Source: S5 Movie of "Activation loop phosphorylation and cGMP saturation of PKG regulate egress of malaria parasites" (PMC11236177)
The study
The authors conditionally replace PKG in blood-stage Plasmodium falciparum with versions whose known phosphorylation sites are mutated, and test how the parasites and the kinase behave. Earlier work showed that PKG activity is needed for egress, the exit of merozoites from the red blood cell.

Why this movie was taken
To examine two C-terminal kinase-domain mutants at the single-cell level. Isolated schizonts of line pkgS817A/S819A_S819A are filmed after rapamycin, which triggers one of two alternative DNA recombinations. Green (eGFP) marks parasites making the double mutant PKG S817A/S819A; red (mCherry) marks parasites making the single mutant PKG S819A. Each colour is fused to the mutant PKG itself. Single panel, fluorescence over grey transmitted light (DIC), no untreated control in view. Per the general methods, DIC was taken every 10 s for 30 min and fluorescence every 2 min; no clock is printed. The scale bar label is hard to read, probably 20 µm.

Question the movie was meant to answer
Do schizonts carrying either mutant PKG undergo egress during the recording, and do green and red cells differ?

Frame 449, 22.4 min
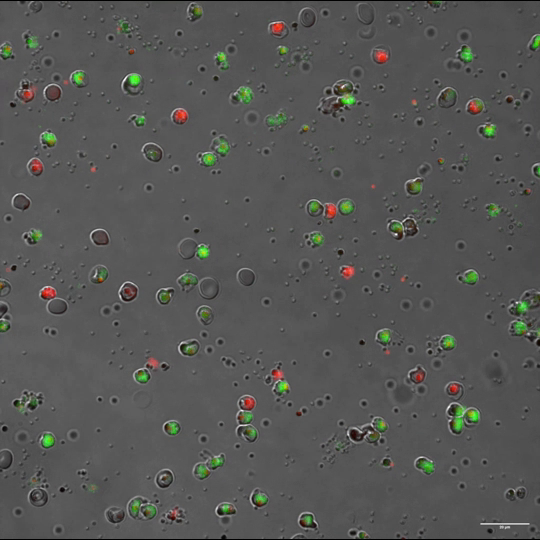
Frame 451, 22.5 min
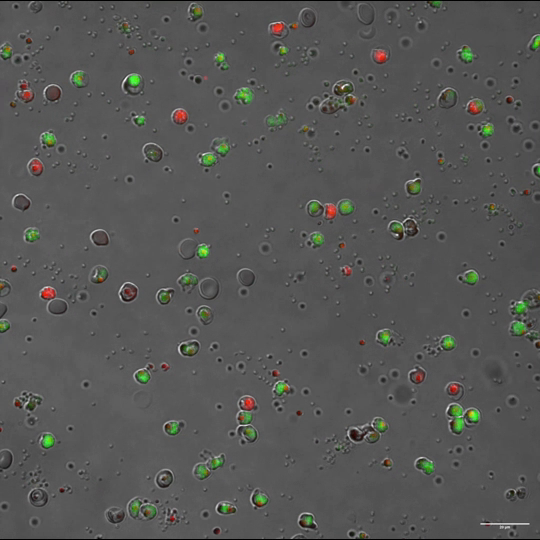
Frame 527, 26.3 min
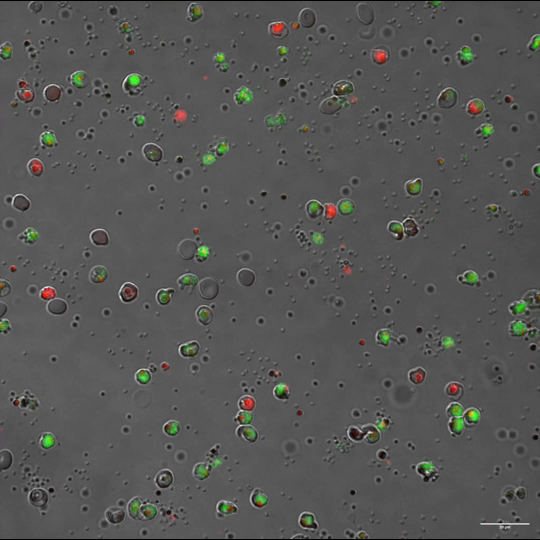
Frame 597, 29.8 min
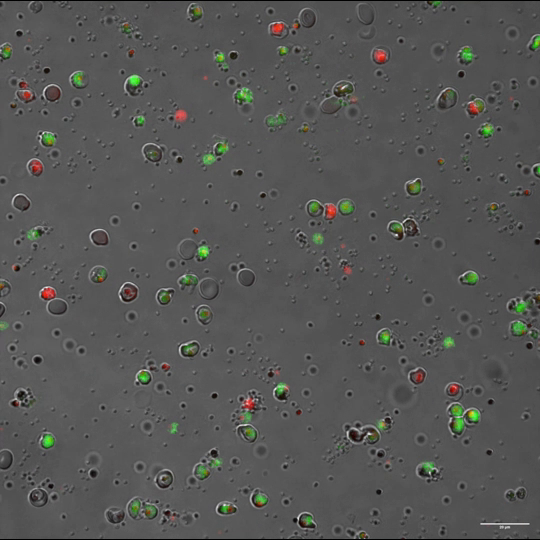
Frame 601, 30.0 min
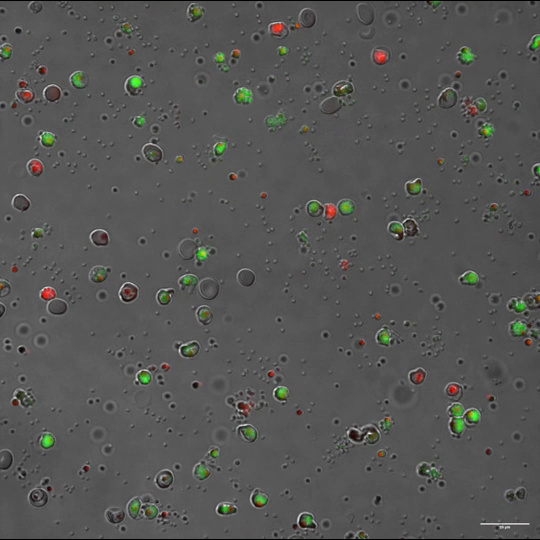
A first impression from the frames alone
Within one apparent host outline, only the mCherry (S819A) parasite releases its merozoites while the eGFP (S817A/S819A) parasite stays compact. Seen: one smooth outline, the size of a single infected cell, holds both tags for almost the whole movie. It becomes two-lobed by 29.8 min. At 30.0 min the mCherry half is a merozoite cluster and the eGFP half is a compact, smooth-rimmed body. Established: egress proceeds from vacuole breakdown to red cell membrane rupture and depends on PKG activity in the parasite. Inference: if both parasites share one red cell, vacuole breakdown is timed by each parasite, and one parasite's rupture opens the shared host without triggering the other. This gives a natural side-by-side comparison of the two mutant kinases in the same host environment. The recording ends seconds later, so a short delay in the eGFP parasite cannot be separated from failure.

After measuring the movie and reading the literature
Two malaria parasites in one outline, one exits
In one cell that looks like a single red blood cell holding two differently coloured malaria parasites, one parasite bursts out while its neighbour is still packed in a smooth round body in the only image that follows; a similar split between two parasites of the same colour in another movie shows that a difference in kinase mutation is not needed to explain it.

The tests that would settle this, a membrane marker or z-stack showing one host, cannot be run on these files, and the film stops one image after the event.

The paper asks whether schizonts with C-terminal PKG mutants can leave the red cell. In S5 Movie one round outline holds an mCherry (S819A) and an eGFP (S817A/S819A) half. Its frame-1 area is 264 px2, against a median of 258 px2 for 58 outlines. It is smooth to frame 595 and two-lobed at 597; at 601 the red half is a merozoite cluster and the green half a smooth-rimmed body. This is seen, in 1 cell. Colour refreshes only at frames 151, 301, 451 and 601, and 603-605 repeat 601, so the end state is one independent image with fresh colour. A green release seconds later is not excluded.

Does the allele explain it? Signal loss is similar, 9 of 20 red and 29 of 66 green objects, but that measure misses release in place. The paper reports egress of both mutants and overlapping growth curves. Against my reading, in 3 of 3 red-green contacts in which red left (the target and two touching pairs), green stayed. In one stack a green cell opened before red. These numbers are too small for a claim either way.

S4 Movie shows that the allele is not needed. One red-red cell is a single outline at frame 357, ruptures at 361, disperses its left lobe and keeps its right lobe compact to 761, about 106 DIC steps. But it was two-lobed at frames 1 and 101, so it may be two apposed cells. A green cluster behaves similarly, less clearly.

My reading is one doubly infected red cell whose parasites release on separate schedules, about 0.6. Two apposed red cells is the main rival, about 0.33. Separate vacuoles are established for these parasites in general and inferred here. A mosaic schizont is unlikely because the tags stay apart.

The source passages read do not mention co-infected cells, and S5 Fig and Fig 3 do not show this one. Keyword searches of six other papers and of titles and abstracts found no account of it, but closed-access egress imaging was out of reach. What is left is a modest lead from 1 mixed and 1 same-colour cell: loss of a shared host membrane may not set off the neighbour. Filming more such cells with membrane markers for many minutes would test it.

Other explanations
1. Two red cells stacked or apposed, each with one parasite. For: no membrane marker; 2 touching red-green pairs in S5 show the same outcome; the target is two-lobed at 597; the S4 control began two-lobed. Against: those pairs have two-lobed outlines from the start, while the target is one outline of median area at frame 1. About 0.33.
2. S817A/S819A PKG delays egress. For: 3 of 3 contacts where red left kept green. Against: red signal lost by more than half in 9/20 objects and green in 29/66, a rough measure; a green cell opened before its red neighbour in one stack; the paper reports equal growth and egress of both. As the cause here, about 0.05; compatible with one host or two.
3. The green parasite releases seconds later. Not excluded: one independent image. It only shortens the stagger.
4. One mosaic schizont with both alleles. Against: soluble tags would be expected to mix, but the halves stay apart throughout. About 0.02.
5. Old colour overlay. Excluded for the final image: colour refreshes at 601 and DIC alone shows cluster versus smooth body.

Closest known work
Nearest: PMC11236177, the source (opened by keyword): same movie and lines, states that both mutants egress. Left as new: the split outcome within one outline, which it does not discuss in the passages read.
PMC11731718 (opened by keyword, a check, no hit; abstract): order of vacuole rounding, vacuole rupture and red cell rupture; same pathway, nothing found on two parasites in one cell.
PMC13183284 (keyword): live imaging of exocytosis and vacuole rupture, the kind of marker needed here; no hit for co-infected cells.
PMC3649973 (keyword): PKG needed for SUB1 discharge and egress; no hit.
PMC3564835, PMC10325081, PMC5824807 (keyword): egress staging, LCAT, gametocyte egress; no relevant hit.
All were keyword-searched, not read through. Closed-access egress imaging was not reachable.

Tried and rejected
Other mixed cells: the S5 colour-adjacency search flagged the target, 277,374 (a two-lobed touching pair), 251,402 (stacked cells) and 330,210 (a red cell that arrives beside green ones; not followed). S4 gave isolated flags only.
Overlay lag as the cause: rejected for frame 601.
Genotype difference: not supported by retained signal, 9/20 red and 29/66 green. That measure is weak: it counts cells that moved as lost and misses release in place (the green cell at 489,130 kept 0.74 although it had opened by frame 449, and the target itself kept 0.57). The 3-of-3 contact count points the other way.
Green triplet in S5: no release at four sampled frames, uninformative.
A check failed for memory; a check failed at its scale-bar step after printing the values used.

